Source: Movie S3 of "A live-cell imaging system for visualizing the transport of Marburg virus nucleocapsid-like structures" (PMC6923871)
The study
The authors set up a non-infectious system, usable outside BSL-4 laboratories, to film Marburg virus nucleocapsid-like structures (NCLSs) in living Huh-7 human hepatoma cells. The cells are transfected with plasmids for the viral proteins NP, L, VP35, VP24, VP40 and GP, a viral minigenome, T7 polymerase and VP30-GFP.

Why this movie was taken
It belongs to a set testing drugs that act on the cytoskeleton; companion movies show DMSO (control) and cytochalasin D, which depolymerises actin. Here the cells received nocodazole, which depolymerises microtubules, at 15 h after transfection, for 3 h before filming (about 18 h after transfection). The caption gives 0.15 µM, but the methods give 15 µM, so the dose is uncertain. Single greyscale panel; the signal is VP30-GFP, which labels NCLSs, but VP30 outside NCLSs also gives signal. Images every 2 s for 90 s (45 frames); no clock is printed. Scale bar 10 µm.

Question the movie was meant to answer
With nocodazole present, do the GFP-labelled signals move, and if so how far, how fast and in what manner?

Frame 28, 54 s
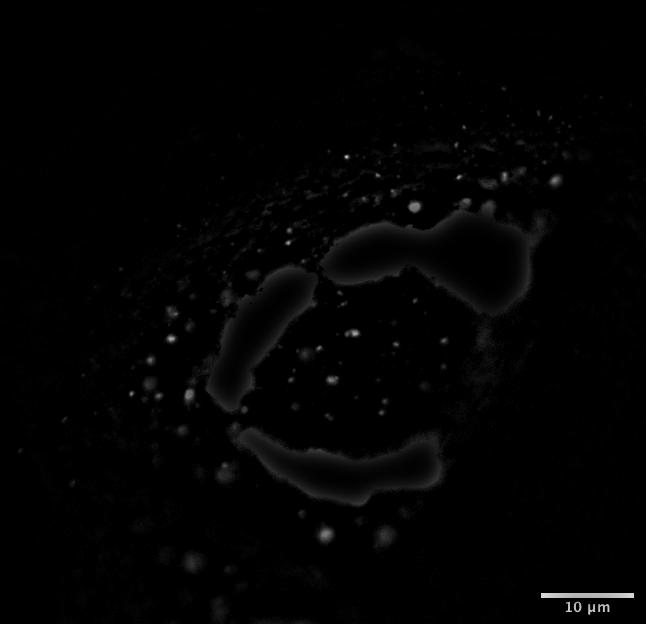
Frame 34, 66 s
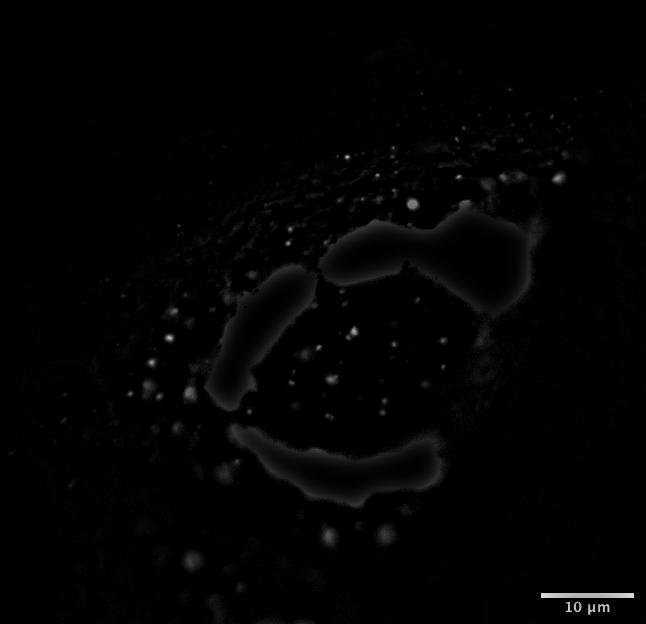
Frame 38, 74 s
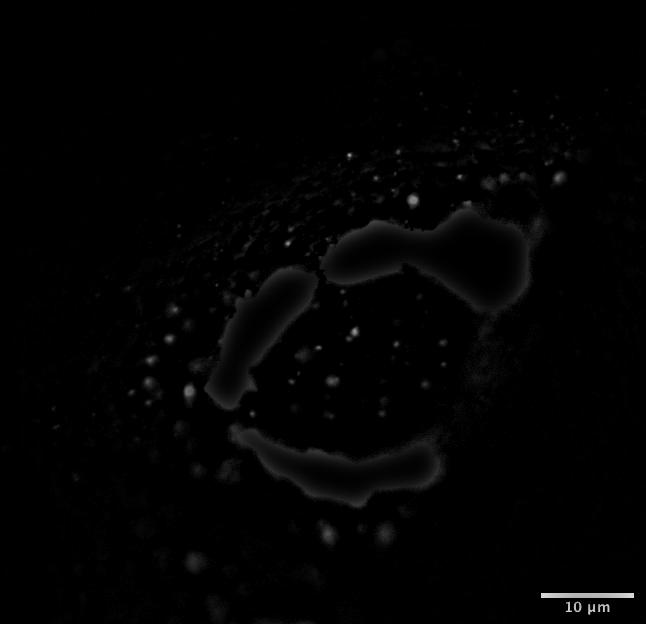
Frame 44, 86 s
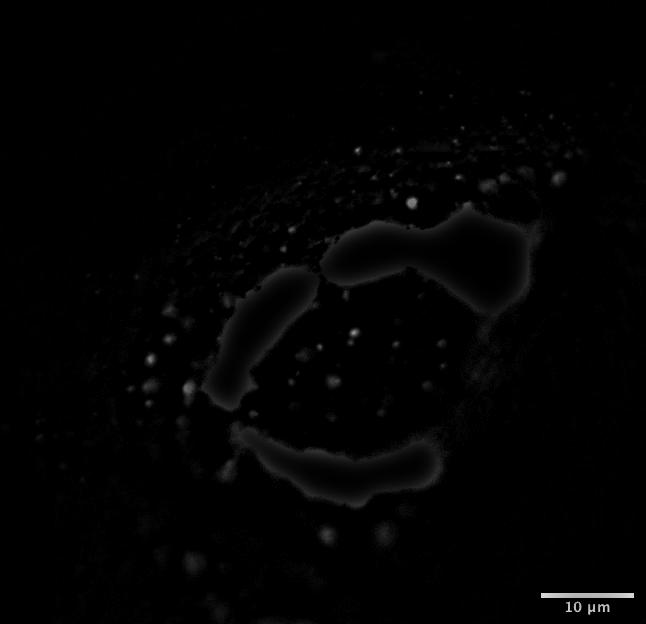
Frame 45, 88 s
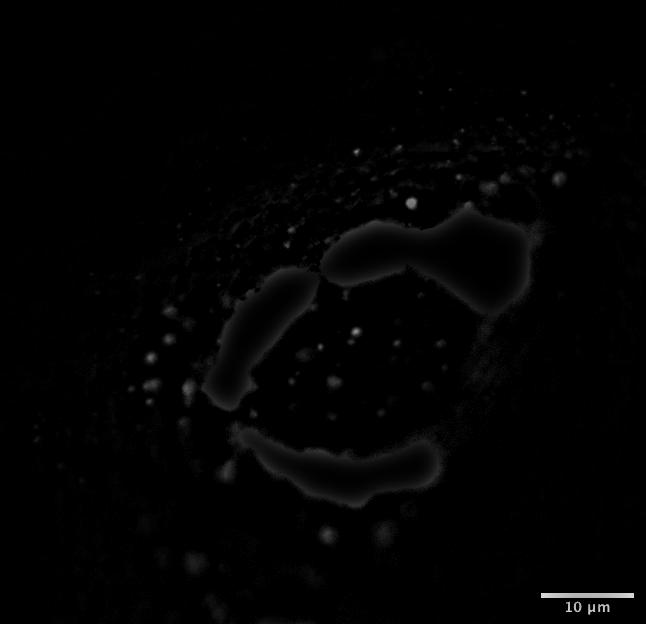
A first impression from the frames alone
A waiting elongated body starts to run only as a runner comes up behind it, then keeps a near-parallel course. In my frame notes, a small VP30-GFP body runs outward from about 48 s. An elongated body a few micrometres ahead stays put until about 68 s, then sets off in the same general direction and covers about 3.5 µm by 88 s. Cargo driven only by its own actin should start at a random time. A start that follows a neighbour's approach could mean a shared track, a passing patch of actin assembly, or a loose link between the two. One pair cannot exclude coincidence.

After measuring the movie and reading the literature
Waiting viral body starts beside a passing neighbour
One virus-like rod at a cell's edge did begin to run when another moving particle came within about 2.5 µm, but across three cells only 11 of 64 starts had a runner that close, about what chance gives, so coincidence is the best reading.

Seen: in this nocodazole-treated cell a small VP30-GFP body (A) runs outward along the left edge from 44-46 s at 0.23 µm/s. An elongated body (B) had lain ahead for at least 56 s, creeping at 0.016 µm/s. At 69 s B goes to 0.18 µm/s and covers 3.5 µm by 88 s, on a course 14° from A's. The frame is steady to about 1 px. This is one pair in one cell.

Not seen: any cause. There is no actin channel, so shared actin, track or link cannot be tested directly.

The geometry is looser than the title. When B starts, A is 2.5 µm off, mostly to the side, and their paths stay 1.2-2.1 µm apart. The gap shrinks during the run, and step changes correlate weakly over nine steps. B had swung its long axis close to its later heading by 50-54 s, with A over 5 µm away; that B was preparing by itself is inference.

Counts decide it. Over this cell, the untreated cell and the DMSO cell, 11 of 64 starts had an approaching runner within 2.5 µm, against 9.4 expected from the same bodies' waiting times (p=0.32). Here alone, 5 of 21 against 2.6 (p=0.09), and 7 against 3.2 at 3 µm (p=0.018). That lean runs against my reading, but four distances were tried, the untreated cell shows none and the DMSO cell nothing significant. Of 91 waiting bodies approached within 2 µm here, four had starts; the rate ratio is 1.4 (0.2-3.7). A planted 20% trigger would show as 6-fold and is excluded, 10% is unlikely, 5% is not excluded. Cytochalasin D leaves no runs to test.

Single cases agree. C, at the same edge, starts at 50 s with A 11 µm away, though a spot was 2.4 µm off some 12 s earlier. Elsewhere a runner overlaps a waiting rod for four frames and leaves on the far side while the rod stays within a pixel; an identity swap is possible but less likely.

The paper pools track lengths and speeds; its text, three figures and four movies say nothing of starts or pairs. The nearest paper opened shows single Ebola nucleocapsid-like structures with their own pulsing actin tails, which fits independent starts. The two founding imaging papers could not be read. Chance meeting, about 80%; a weak local effect remains possible.

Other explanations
Local patch of actin assembly or activation reaching both bodies: ~9%. For: similar heading and speed after 69 s; the lean in this movie. Against: no excess in the pooled starts; B aligned before A was near. No actin label, so untested.
Shared track: ~4%. Against: A never enters B's lane (1.2-2.1 µm apart). A broad bundle at that spacing is not excluded.
Loose physical link: ~3%. Against: the gap changes 2.49 -> 1.38 µm; step correlation is weak, though nine steps cannot exclude it.
Cell-edge flow, stage drift or focus change: ~3%. Against: registration <=~1 px; B moves about 33 px while bodies at (93,412) and (131,392) shift only a few px. Local flow was not mapped.
Direct collision: ~1%. Centres never closer than 1.38 µm.
For the overlap counter-case, an identity swap cannot be excluded. Pass-through is favoured by brightness: before overlap waiter 29-37, runner 20-27; in frames 25-27 the staying body 30-32, the leaving one 20-24; but in frames 28-29 both are 31-33.

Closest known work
Nearest opened: PMC7407605: single Ebola NCLSs carry their own pulsing actin tails (about 80% of directed tracks), with pulses appearing to match direction changes. Same: individually driven, uneven motion. Differs: Ebola, actin labelled, no test of neighbours. Left as new: only the uncoupled start timing counted here in three Marburg cells, and one unexplained pair. PMC12886712 (passages): MARV nucleocapsids with actin and IQGAP contrails at one end. PMC4199773 (passages): MARV transport, IQGAP1 at the rear. PMC12607913 (passages) and PMC12428937 (passages): transport of MARV/EBOV NCLSs. No coupled starts in the passages read. PMC3761630 and PMC5798334, the original live-imaging papers, are not in the open collection and are unchecked. Searches for triggered or hitchhiking actin-driven cargo gave no match.

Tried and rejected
First start detector (57 events here) included inclusion edges; replaced by one masking bright regions (21 events). First planted control suggested tenfold for a 10% trigger, but it was not scored like the data; rescored with the same window it is 4.4-fold, and the earlier power claim is withdrawn. The 3 µm result in this movie (p=0.018) is reported but not relied on: four distances tried, absent in S1, not significant in S2 or pooled. Heading was part of no rate test; a heading-specific coupling is untested. Automatic tests keep only bodies tracked continuously for >15 frames and may lose identity on overlap, so they can miss starts by contact; they found B but missed slow-starting C. (116,268), frame 31, starts with a runner at 2.7 µm but opposite heading (cos -0.94), identity uncertain. It stays in the counts.

